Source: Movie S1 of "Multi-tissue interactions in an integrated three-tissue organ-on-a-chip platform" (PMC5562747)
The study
The authors build liver, heart and lung tissue models from human cells, house them in small perfused microreactors that can be connected by fluid flow, and test how the tissues respond to drugs alone and in combination.

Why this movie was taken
It is the no-drug baseline recording of a cardiac organoid. These organoids are spheroids of about 1,000 cells, made from human iPS cell-derived cardiomyocytes with 10% human primary cardiac fibroblasts; for the chip they are embedded in a fibrin-gelatin gel. The text describes filming with a camera system built onto the microreactor housing. It is a single view that looks like plain transmitted light; no fluorescent marker is described, so the pinkish colour reports nothing specific. No drug label, clock or scale bar is seen in the frames supplied, and frame interval and duration are not stated. About 373 of the 1,117 frames are distinct, so many are repeats.

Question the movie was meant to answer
What, if any, movement does the organoid show without drug, where in it, and with what timing?

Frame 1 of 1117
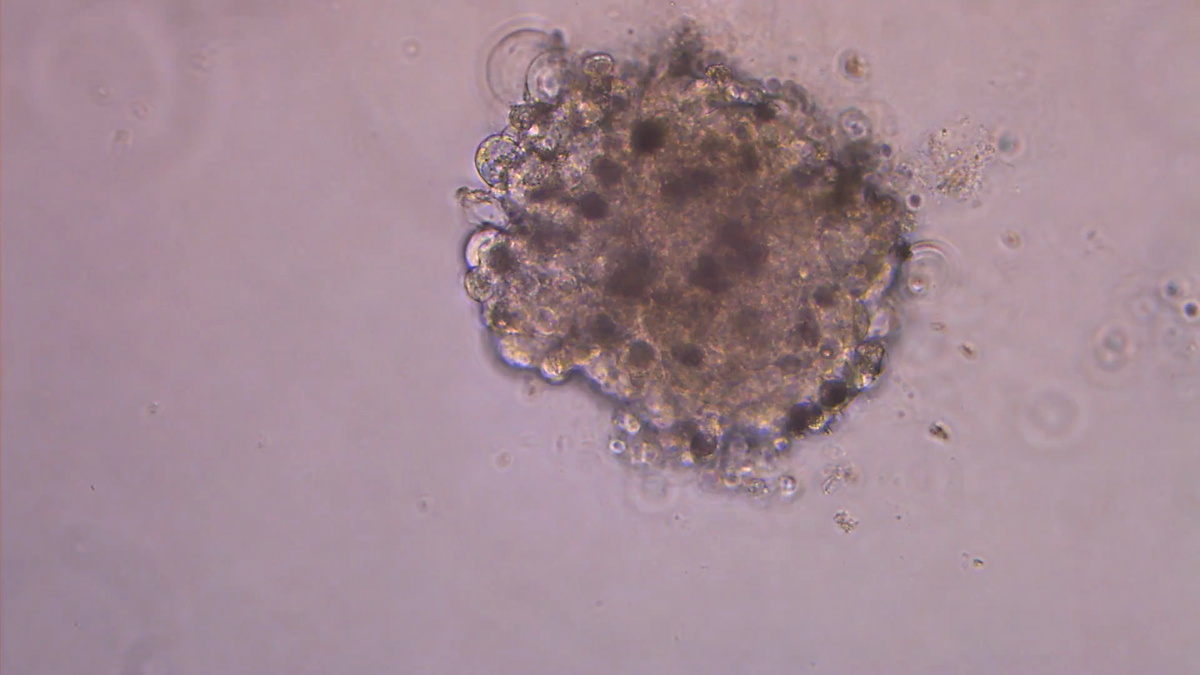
Human iPS cell-derived cardiomyocytes, with about one in ten cells a primary cardiac fibroblast, have packed together into a single compact organoid. Cardiomyocytes like these usually fire spontaneously: the membrane depolarises, calcium enters and triggers more calcium release from internal stores, and the myofibrils shorten until calcium is pumped back out. In other cardiac spheroids, gap junctions pass each depolarisation from cell to cell so the mass contracts nearly as one, while fibroblasts supply matrix that helps hold the cells together and transmit force. With no drug present, this recording asks whether this organoid beats, which regions move, and how regularly, giving a baseline for later drug tests.

For now, the tissue is a cohesive, multilayered mass whose thick core blocks much of the light, so individual cells blur together there. At the edge, cells are rounder and more loosely held, and clear, thin-walled blebs bulge outward; with the granular fragments nearby, these probably mean that some surface cells are damaged or shedding. The dense round bodies in the mass could be dying cells or compact cell clumps; transmitted light cannot identify them. A single frame cannot tell contracted from relaxed muscle, so beating remains to be shown.

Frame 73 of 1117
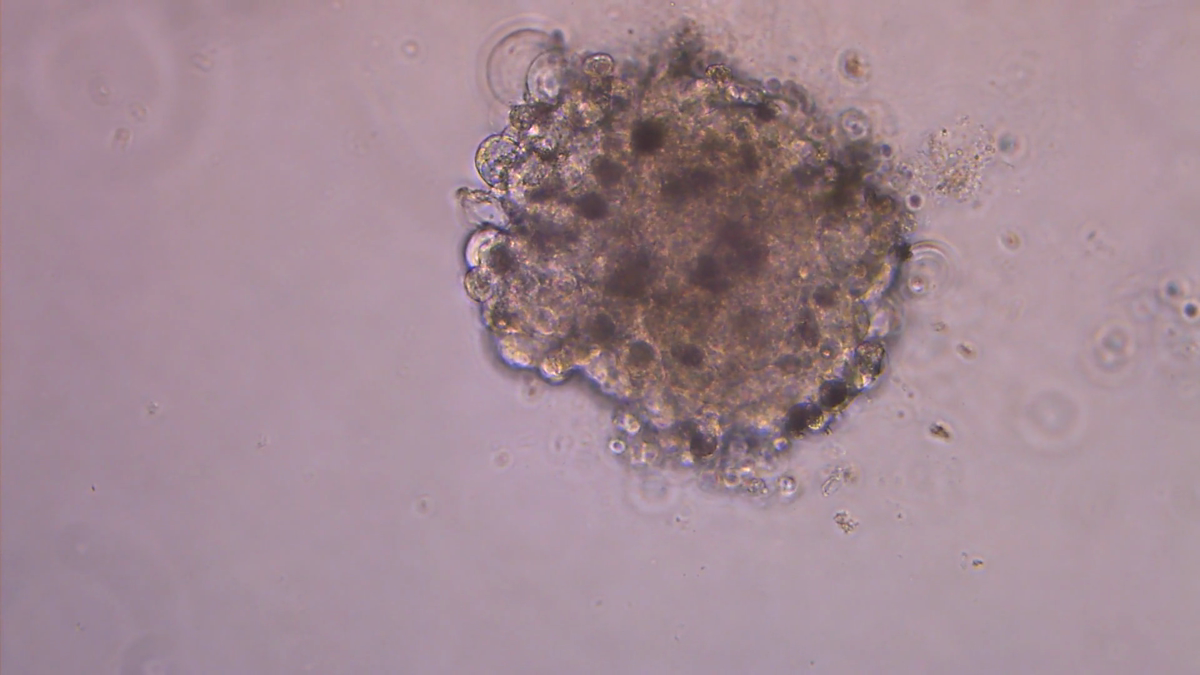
The organoid makes one brief, partial contraction and then relaxes. The rim opposite the large blebs starts inward around frame 38, peaks near 47 at about 2% of the organoid's width, and is almost back by 61; a trace of displacement remains at frame 73. Distant loose particles stay put, so the camera is still. Particles right beside the active rim are pulled along by up to about 1%, as if the tissue tugs on a surrounding matrix, probably its gel.

This quick, reversible shortening fits a cardiomyocyte beat: calcium lets myosin pull on actin, then is pumped away, and recoil of matrix and neighbouring cells probably restores the rim. The middle of the core barely shifts. The blebbed side is not still, however: near the largest bleb it moves by only about 0.5% or less, but its margin farthest from that bleb shifts outward by roughly 1%. Cells there are probably being pushed or tilted by the contraction opposite rather than shortening themselves. One twitch gives no rhythm, and without a known frame interval its duration cannot be stated.

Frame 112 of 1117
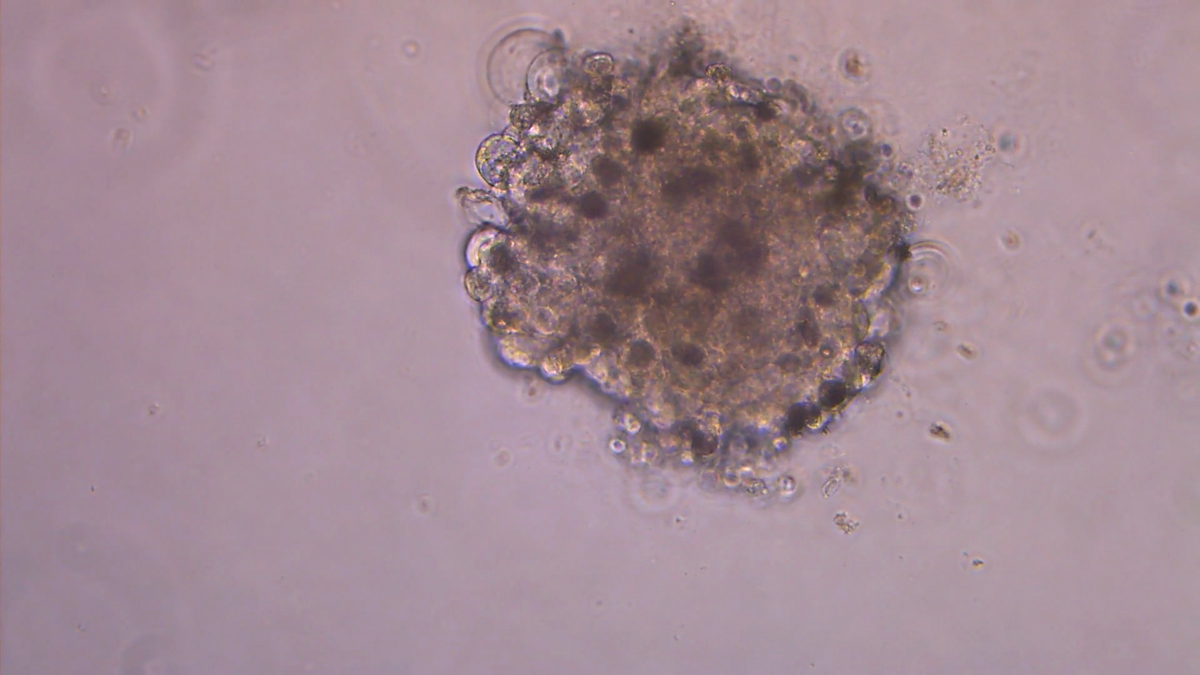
The organoid stays relaxed through this interval. The rim that drew inward around frame 47 loses its last trace of displacement, creeping outward by less than 0.2% of the organoid's width, and no region shortens again. The fast twitch is thus followed by a pause of about 50 frames, much longer than the twitch itself.

A pause like this fits diastole: calcium has probably been pumped back into stores and out of the cells, leaving myosin largely unable to pull on actin, while matrix and gel finish recoiling. In other iPS-derived cardiomyocytes with pacemaker activity, a slow diastolic depolarisation drives the membrane to threshold and fires the next beat (PMC8245366), but transmitted light cannot show whether that is happening here. A second contraction is needed to tell whether the organoid keeps a rhythm, and without a frame interval the pause cannot be called slow or fast. The blebs are also unchanged, so no further surface damage is evident.

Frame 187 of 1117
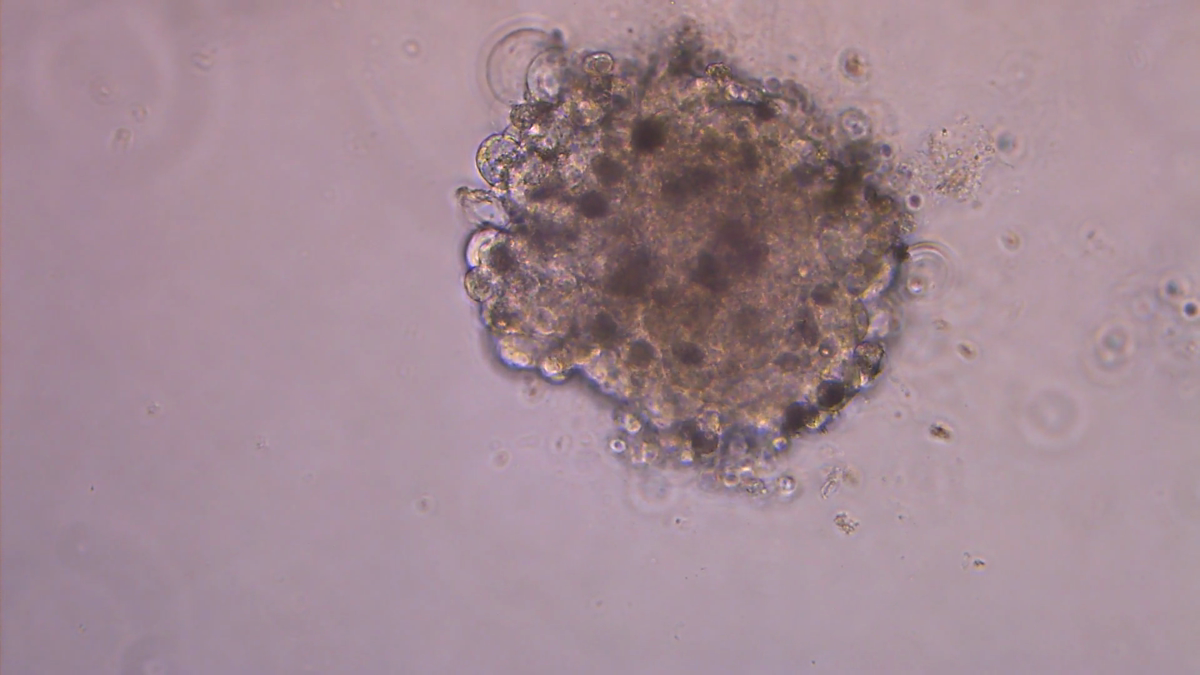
The organoid contracts a second time, so the earlier twitch belongs to a series of spontaneous beats, and by frame 187 a third contraction has begun. In the second beat the rim opposite the large blebs starts inward around frame 113 and peaks near 121 at about 2% of the organoid's width, with the edge carrying the dense bodies also moving toward the core. Most of this is undone by 137, and the rest fades until about 185. At 187 the rim is already in by about 0.7%, and the dense bodies are further along their own stroke. Distant particles hold still, so the cells are shortening rather than the whole organoid drifting.

Deeper tissue next to the active rim moves less. The blebbed side's far margin again shifts outward by about 1% and then returns, while the area around the large blebs moves little. Coupled cardiomyocytes on the active side probably depolarise together, and the rest of the mass is pulled or pushed; weaker, damaged or more tethered cells could explain the quieter side.

The two peaks are about 74 frames apart, with a long resting phase between, and the third onset comes at a similar spacing, a first hint of regularity.

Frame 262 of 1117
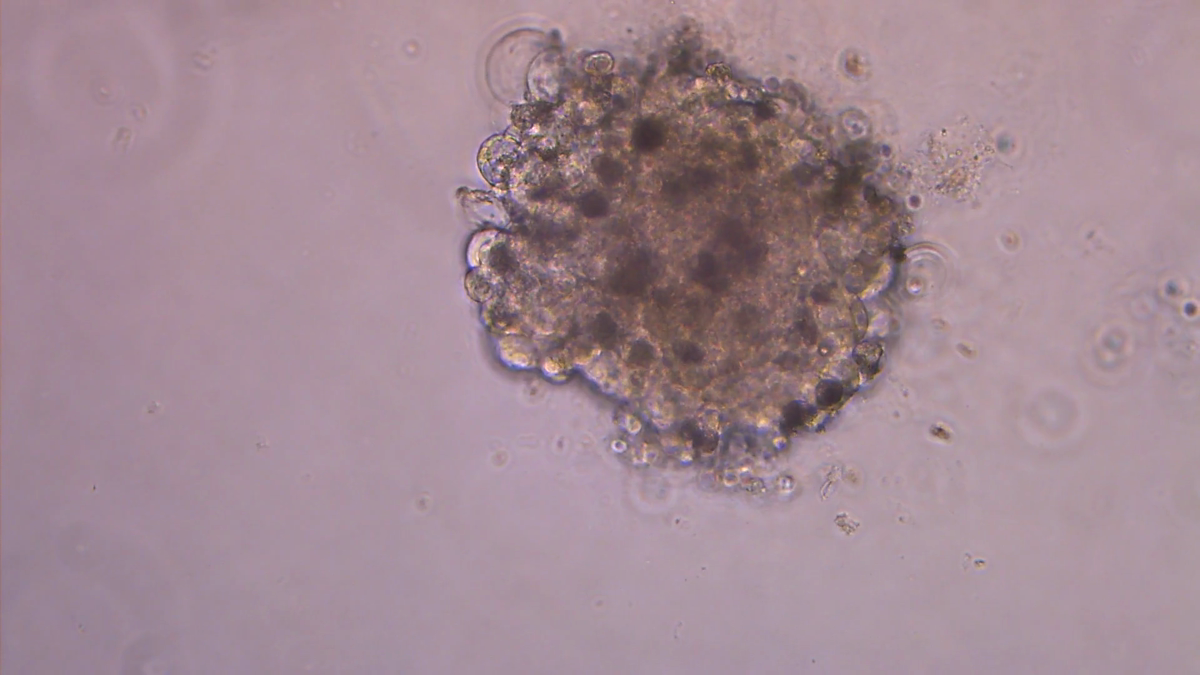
The organoid completes its third beat and, by frame 262, is partway into a fourth. The cardiomyocytes opposite the large blebs, already shortening at 187, pull the rim in to a peak of about 2% of the organoid's width near frame 195 and are re-lengthening by 199. The rim is nearly back by 212 and at rest at 249; at 262 the same rim, including the dark patch beside it, is in by about 1.4% and still moving. The middle of the core hardly shifts, while the blebbed side's far margin is again displaced outward, probably passively.

Repeated shortening of the same region suggests one stable, coupled group of cells, probably triggered by its own pacemaker-like cardiomyocytes, though the trigger site is not visible.

The first three peaks are about 74 frames apart, and the fourth contraction begins about 73 frames after the third began. The rhythm is therefore regular so far, and no extra beat occurs during the rests.

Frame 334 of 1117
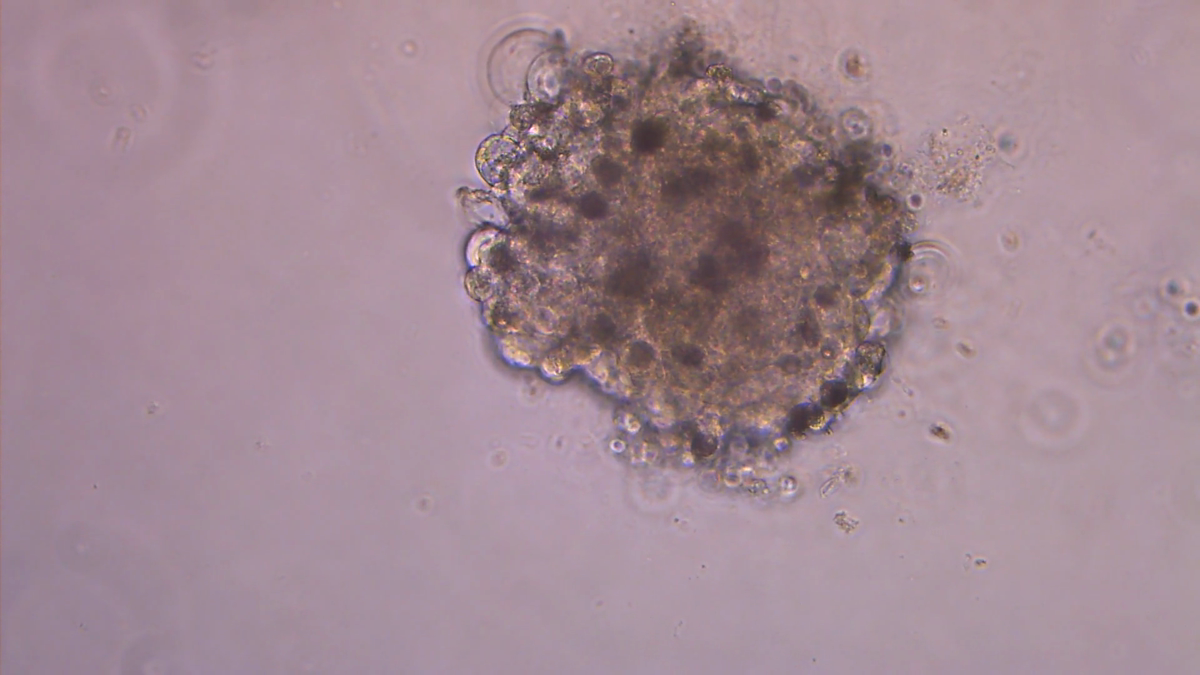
The organoid completes its fourth beat and then rests. The cardiomyocytes opposite the large blebs, still shortening at frame 262, bring the rim to its furthest point near 267, about 2% of the organoid's width, and by 274 have let about half of that go. By 286 only about 0.2% is left, and from 298 to 333 the tissue holds its relaxed shape.

Frames 262 and 274 thus lie on either side of one short peak rather than showing a held contraction, as expected if calcium rises and is cleared in a single transient. Rest still takes up more of each cycle than movement does.

By 274 the dense bodies at the edge are most of the way back, although the side rim is only half relaxed and one more central dense body is still drawn in. Regions therefore do not relax in step, perhaps because excitation reaches them at different times or because they carry different loads.

The fourth peak comes about 72 frames after the third, so the rhythm holds and the next beat is due soon.

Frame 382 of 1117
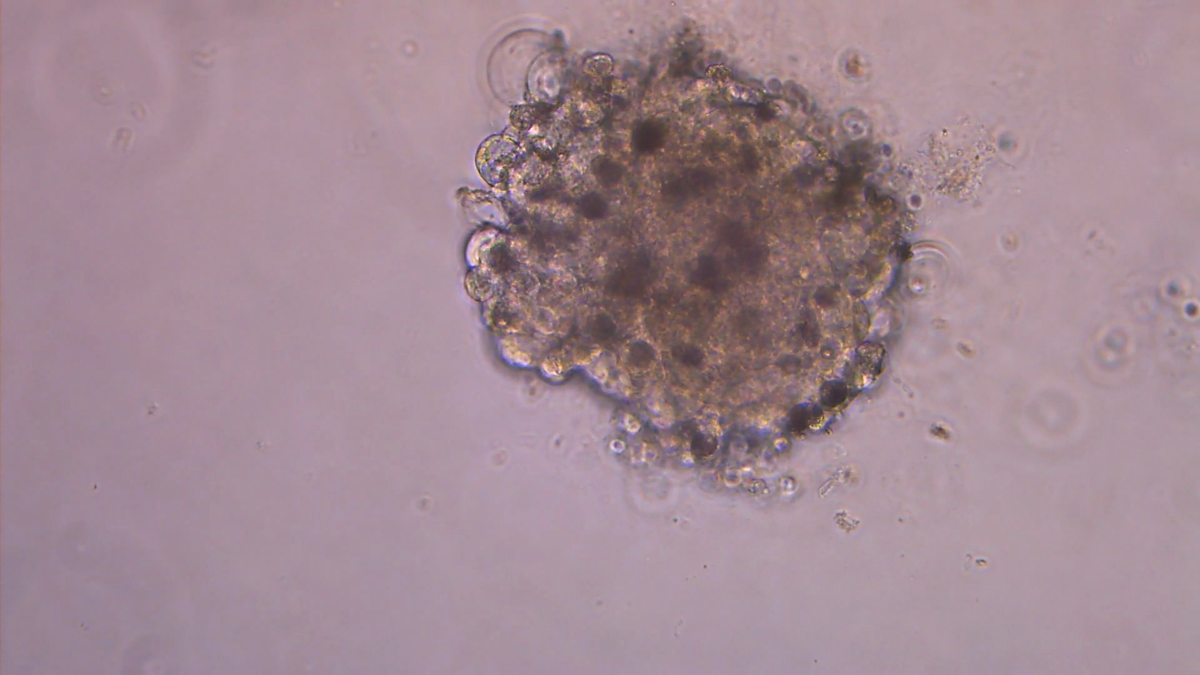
The organoid makes its fifth beat on schedule, and this one shows that it shortens faster than it relaxes. The cardiomyocytes opposite the large blebs are at rest at frame 333 and have pulled the rim in by just over 2% of the organoid's width by 342. They are roughly halfway back at 350 and mostly recovered at 358, with a small remainder fading from 366 to 382. Most of the shortening takes about six frames, whereas a similar share of the return, including its slow tail, takes nearly 20.

This asymmetry fits a fast, calcium-triggered contraction followed by slower calcium removal, cross-bridge detachment and elastic recoil. The dense bodies at the edge move in with the rim, while inclusions deeper in move less and the middle of the core hardly at all, so the pull fades across the mass. The blebbed side's far margin moves outward instead, by about 1%, probably pushed or tilted.

The average spacing of about 74 frames supports a fairly steady pacemaker, probably within the coupled cells.

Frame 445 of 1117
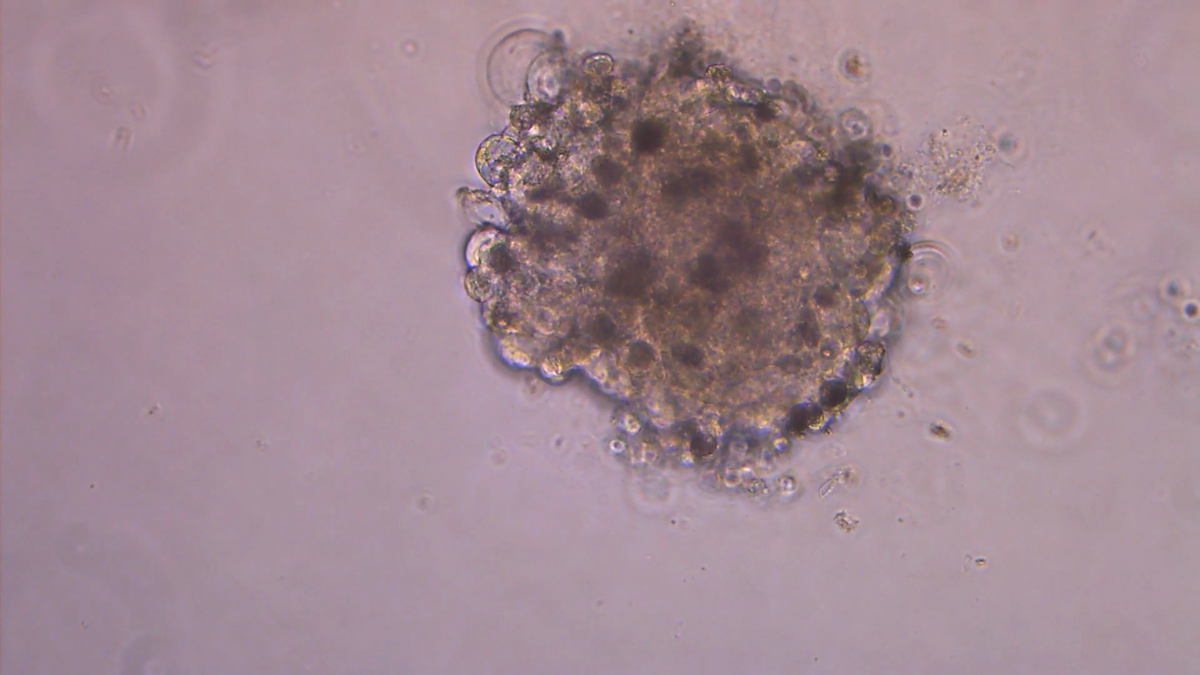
The organoid beats a sixth time, again on schedule. The cardiomyocytes opposite the large blebs are relaxed at frame 403, have pulled the rim in by about 1.7% of the organoid's width at 413 while still shortening, and peak near 417 at just over 2%. At 424 they are about halfway back, and by 445 the rim is essentially at rest. The fast part of the twitch takes about 20 frames of a roughly 74-frame cycle, and a slow tail of re-lengthening follows. The rest of the cycle leaves time for calcium removal to finish and for pacemaker cells, probably, to drift back to threshold.

Inclusions just inside the rim move inward about half as far as the rim, deeper ones less, and the middle of the core hardly at all. This gradient means the tissue between rim and core is itself compressed with each beat. Active shortening there is the likely cause, though passive squeezing by neighbouring cells is possible. The core may contract weakly or be held by balanced pulls.

The latest spacing, about 74–75 frames, supports a steady rhythm.

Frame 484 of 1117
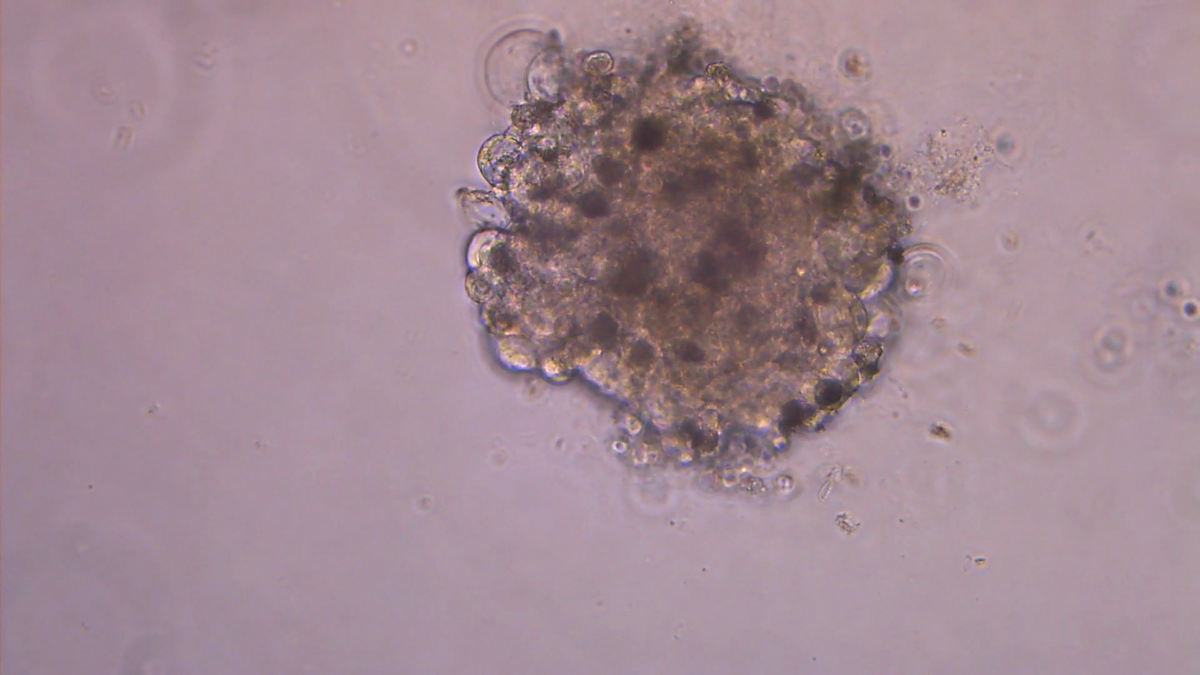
The organoid starts its seventh beat, again on schedule, and frame 484 catches it partway through shortening. The cardiomyocytes opposite the large blebs rest from about 460 through 477 and begin to move near 481; by 484 they have pulled the rim in by about 1.3% of the organoid's width, over half a full stroke. So steep a rise fits near-simultaneous calcium release across well-coupled cells. The dense bodies at the edge are already through about three-quarters of their own stroke, slightly ahead of the side rim, which could mean earlier activation or a lighter load there. The middle of the core hardly shifts, and the blebbed side's far margin has begun to move outward.

Rounded cell outlines just inside the active rim look sharper than at rest, so this tissue probably also moves toward or away from the viewer. Muscle keeps nearly constant volume, so cells that shorten must thicken; tilting of the rim is another possibility. Either way, the in-plane shift may understate the motion.

Spacings averaging about 74 frames over six intervals support a steady pacemaker. Relaxation has yet to be seen.

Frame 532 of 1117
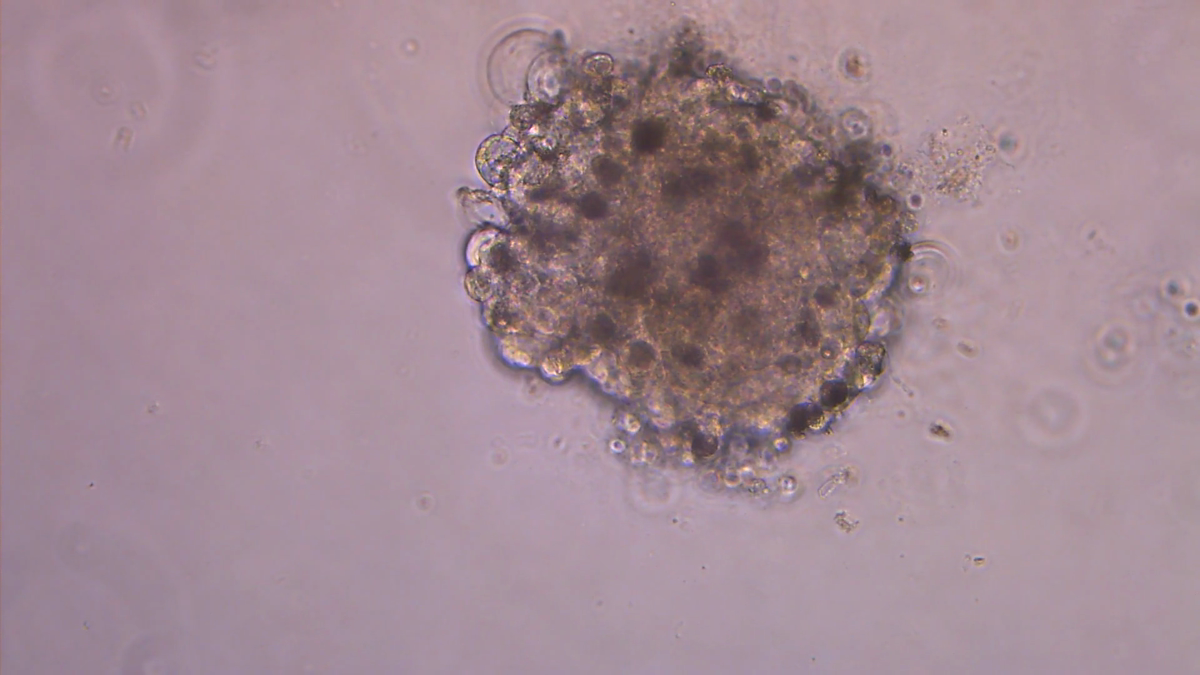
The organoid finishes its seventh beat and rests. The cardiomyocytes opposite the large blebs go on shortening after frame 484, to about 2% of the organoid's width near 490, and are close to that peak at 492. About three-quarters is undone by 500; a small remainder at 508 fades through 532.

Relaxation probably follows calcium being pumped away and myosin releasing actin, with stretched matrix and compressed neighbours pushing the rim out. Cell outlines inside the rim are sharp at 484 and 492 but soften by 500, which ties the suspected motion along the viewing axis to the beat itself.

The return has two parts, a fast release over roughly eight frames and a slow tail of some 20 to 30, so relaxation as a whole is clearly slower than shortening. Lingering cross-bridges or sluggish, viscous recoil of matrix and gel could produce the tail. No extra beat is seen during the rest, as a steady pacemaker would predict.

